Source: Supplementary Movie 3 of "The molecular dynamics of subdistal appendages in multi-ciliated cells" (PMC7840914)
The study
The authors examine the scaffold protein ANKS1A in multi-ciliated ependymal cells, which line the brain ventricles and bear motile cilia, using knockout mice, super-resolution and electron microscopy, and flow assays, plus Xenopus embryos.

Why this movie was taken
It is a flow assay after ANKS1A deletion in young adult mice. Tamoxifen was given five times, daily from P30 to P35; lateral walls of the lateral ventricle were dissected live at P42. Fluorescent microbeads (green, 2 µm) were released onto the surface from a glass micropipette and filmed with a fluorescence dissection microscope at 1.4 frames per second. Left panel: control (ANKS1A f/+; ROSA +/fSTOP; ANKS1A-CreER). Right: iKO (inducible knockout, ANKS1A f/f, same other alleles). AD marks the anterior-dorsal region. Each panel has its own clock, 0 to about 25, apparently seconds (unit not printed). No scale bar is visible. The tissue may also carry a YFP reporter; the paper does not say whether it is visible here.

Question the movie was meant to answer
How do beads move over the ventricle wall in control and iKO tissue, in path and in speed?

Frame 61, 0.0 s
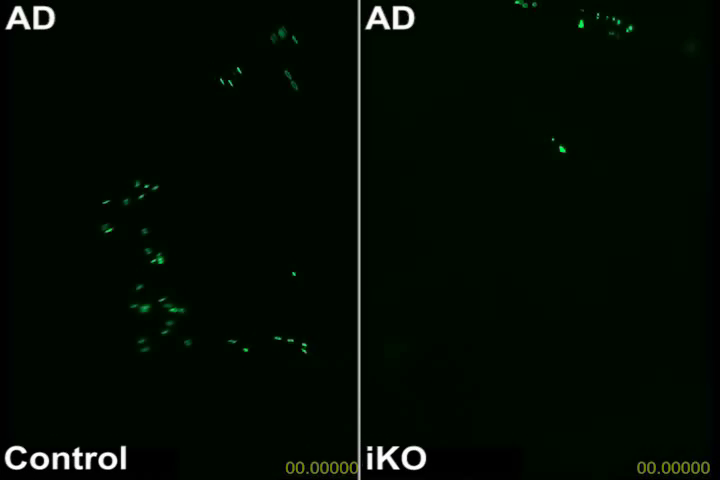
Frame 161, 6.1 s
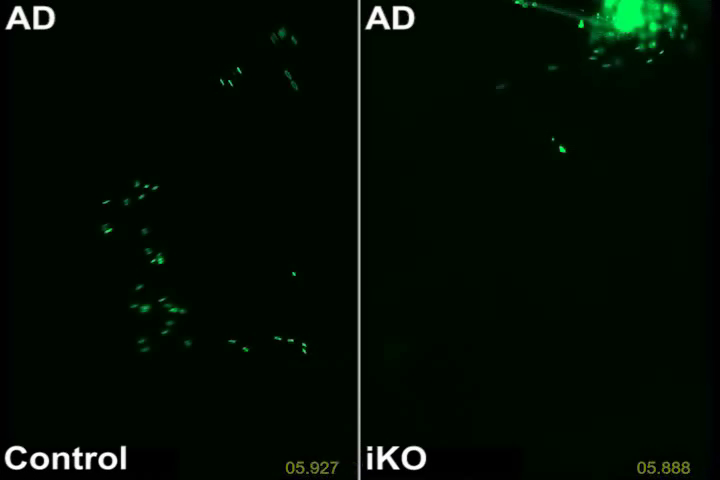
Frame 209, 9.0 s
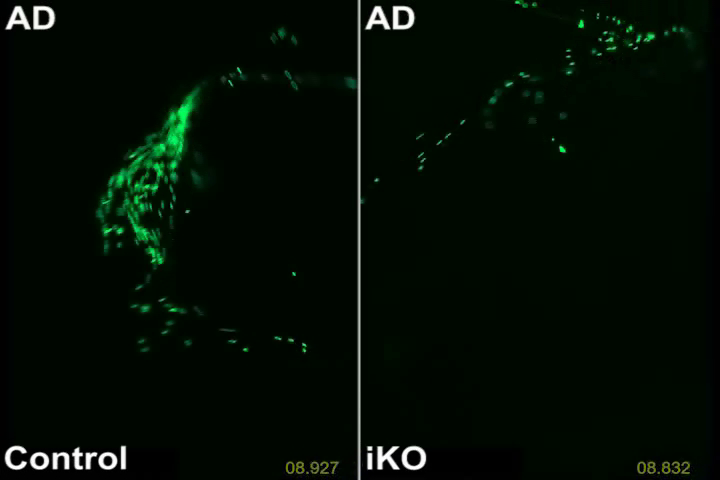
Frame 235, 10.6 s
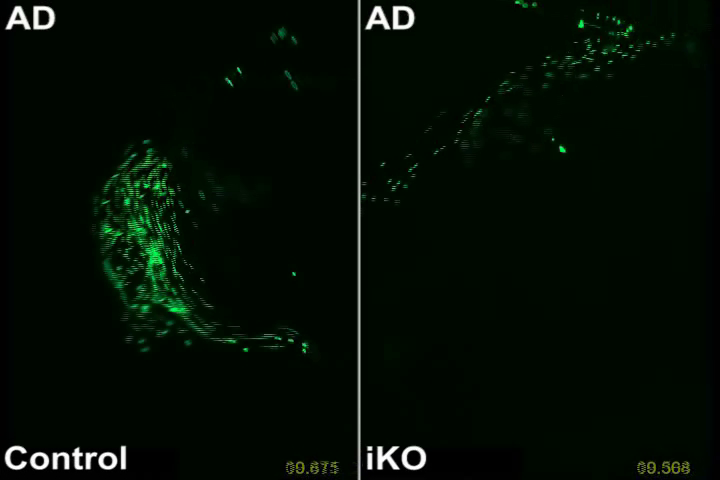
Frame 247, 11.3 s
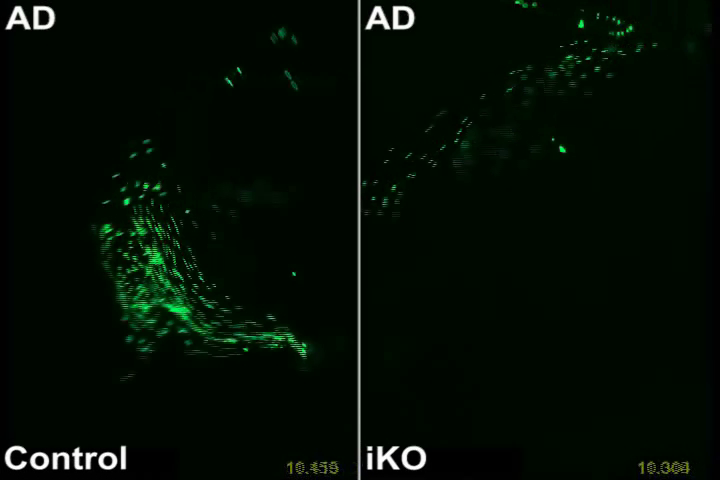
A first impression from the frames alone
Stuck control beads are elongated inside the ciliary stream but compact outside it, so they may report local ciliary beat. Seen: under the same exposure, most stuck control beads in the stream are drawn-out streaks. The two isolated stuck beads on the inner side of the bend are compact; one is there from the start and the other is caught at about 9 s. Most iKO stuck beads also look more compact. The streaks keep their shape before, during and after the pulse, so passing flow does not cause them. A sharp bead beside streaked ones argues against whole-field vibration or camera blur. Many bend streaks lie obliquely to the moving beads' tracks, and newly caught beads near the start of the ventral row tilt differently from the older ones further along it. Inference: beads held in ciliary tufts may be swung many times per exposure. Streak length would then give stroke amplitude and streak axis the beat axis, which need not match the net current. If so, the compact iKO beads might sit on weakly beating or unciliated surface. Doublets and defocus remain possible.

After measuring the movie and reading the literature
Bead streaks probably come from optics, not cilia
Stationary beads look like streaks most likely because this microscope stretches out-of-focus spots along two roughly perpendicular directions, since similar streaks appear on beads that seem to sit on the glass pipette and on freely drifting beads, so streak length should not be read as ciliary beating.

The first reader proposed that stationary beads on the control ventricle wall are streaks because cilia swing them. If true, a slow flow movie would map ciliary stroke.

The decisive tests, a focus series or arrested cilia, are not available, and no tracked bead switched streak axis (0 of 9 tracks). What follows is therefore indirect.

The streaks are real and stable: 22 of 36 stuck control beads before the pulse and 33 of 60 after exceed an aspect ratio of 1.8, and none of 15 matched elongated beads turned by more than 20 degrees. The link to the stream is loose: 8 of 21 bend beads were compact before the pulse, and one of the two inner beads is small but elongated on measurement.

The useful comparison is with beads that cilia should not hold. In the Movie 1 knockout, six stationary beads lie along what I take to be the pipette, because the bead jet runs along it. Away from the tip they pass from compact to streaks of aspect ratio 3, then to a broad blur, all tilted 106-122 degrees. In the same panel, beads drifting freely are stretched across their path in 6 of 6 tracks. Streaks like those in the bend thus arise without a tuft. In the Movie 3 control, beads near the pipette and in the bend are tilted 119 and 29 degrees, a right angle apart, as they are in Movie 1. Perpendicular stretching on opposite sides of focus is how an astigmatic image behaves. So streak shape probably reports height relative to focus, and compact iKO beads say nothing about weak beating. Heights were not measured.

Several results count against this. The Movie 1 wild-type pipette line is not elongated (0 of 7), nor is any of 23 static beads in that panel, so the aberration would have to differ between recordings. The ventral row fits neither axis (0 of 4, then 1 of 6). The bend axis on a bead free of the tissue rests on one drifting track. The hollow look of some spots does not discriminate, since the dip lies along the long axis. I therefore put optics at 83% and leave 9% for swinging by cilia.

The paper reports only tracks and speeds; Figs 3 and 5 show the streaks without comment, and the supplements searched do not mention them. Beads on isolated cilia have been tracked at high speed, as have ventricular cilia. The finding is best treated as a probable optical artefact and a caution.

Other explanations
1. Beads swung by beating cilia (first reader). For: axis is consistent within the bend (11 of 11), the ventral row fits neither optical axis, and iKO and inner beads are rounder. Against: equal or longer streaks on 4 of 6 beads of the Movie 1 KO pipette line (AR 1.9-3.1) and across the path of drifting beads in 6 of 6 tracks; no beat was resolved; lengths of about 23 um compare with 3.6 um for a bead on an isolated tracheal cilium (not an ependymal tuft, and my scale is approximate). About 9% as the main cause of the bend streaks; a small added contribution is not excluded.
2. Doublets or aggregates. For: some large bright spots, e.g. (160,260) and the large iKO spot. Against: two 2 um beads span little over 1 px and would not share axes. About 5% as main cause, likely for a few spots.
3. Flow motion blur. Affects some fast beads (iKO fast movers: 7 of 12 elongated within 30 deg of track). Cannot explain still beads. About 1%.
4. Vibration or camera shake: predicts one axis per panel; Movie 3 control has at least two. About 1%.
5. Encoding: blended frames exist (frame 235), but shapes hold on clean frames and in the printed stills. About 1%.

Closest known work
Nearest: PMC4585720 (opened in passages): astigmatism encodes axial position as ellipticity of the point image. Same principle; differs in being deliberate, calibrated and at single-molecule scale. Left as new: nothing biological, only a caution for this assay.
PMC6197291 (opened in passages): beads on tips of isolated tracheal cilia tracked at high speed, amplitude 3.6 um. Same idea of reading a stroke from an attached bead; differs in resolving the oscillation, with 0.2 um beads.
PMC11870595 (opened in passages): ventricle-wall ciliary motion and bead flow at 65-120 fps. Same tissue; differs in reading beat from stained cilia.
PMC5651853 (opened in passages): ependymal beat frequency and angle classes. PMC9315228 (opened in passages): no usable cilium length. PMC5510807 (abstract only): beads as tracers over nasal cilia.

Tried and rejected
Neighbour-subtracted mover shapes can fake an axis across the track, so shapes were remeasured on raw frames; the Movie 1 KO result held. Searched for a bead that switches axis through focus: none in 9 tracks. Hollow ellipses as proof of defocus: withdrawn, because the dip is along the long axis and negligible across it. Movie 1 WT as a second pipette series: it does not show elongation (0 of 7). Movie 3 movers as a test: only 1 usable slow track in the control and none in the iKO. Physical length as the main argument: dropped, since scale was matched by eye and second moments include the point-image width. Literature searches on astigmatic artefacts in dissection microscopes found nothing specific.

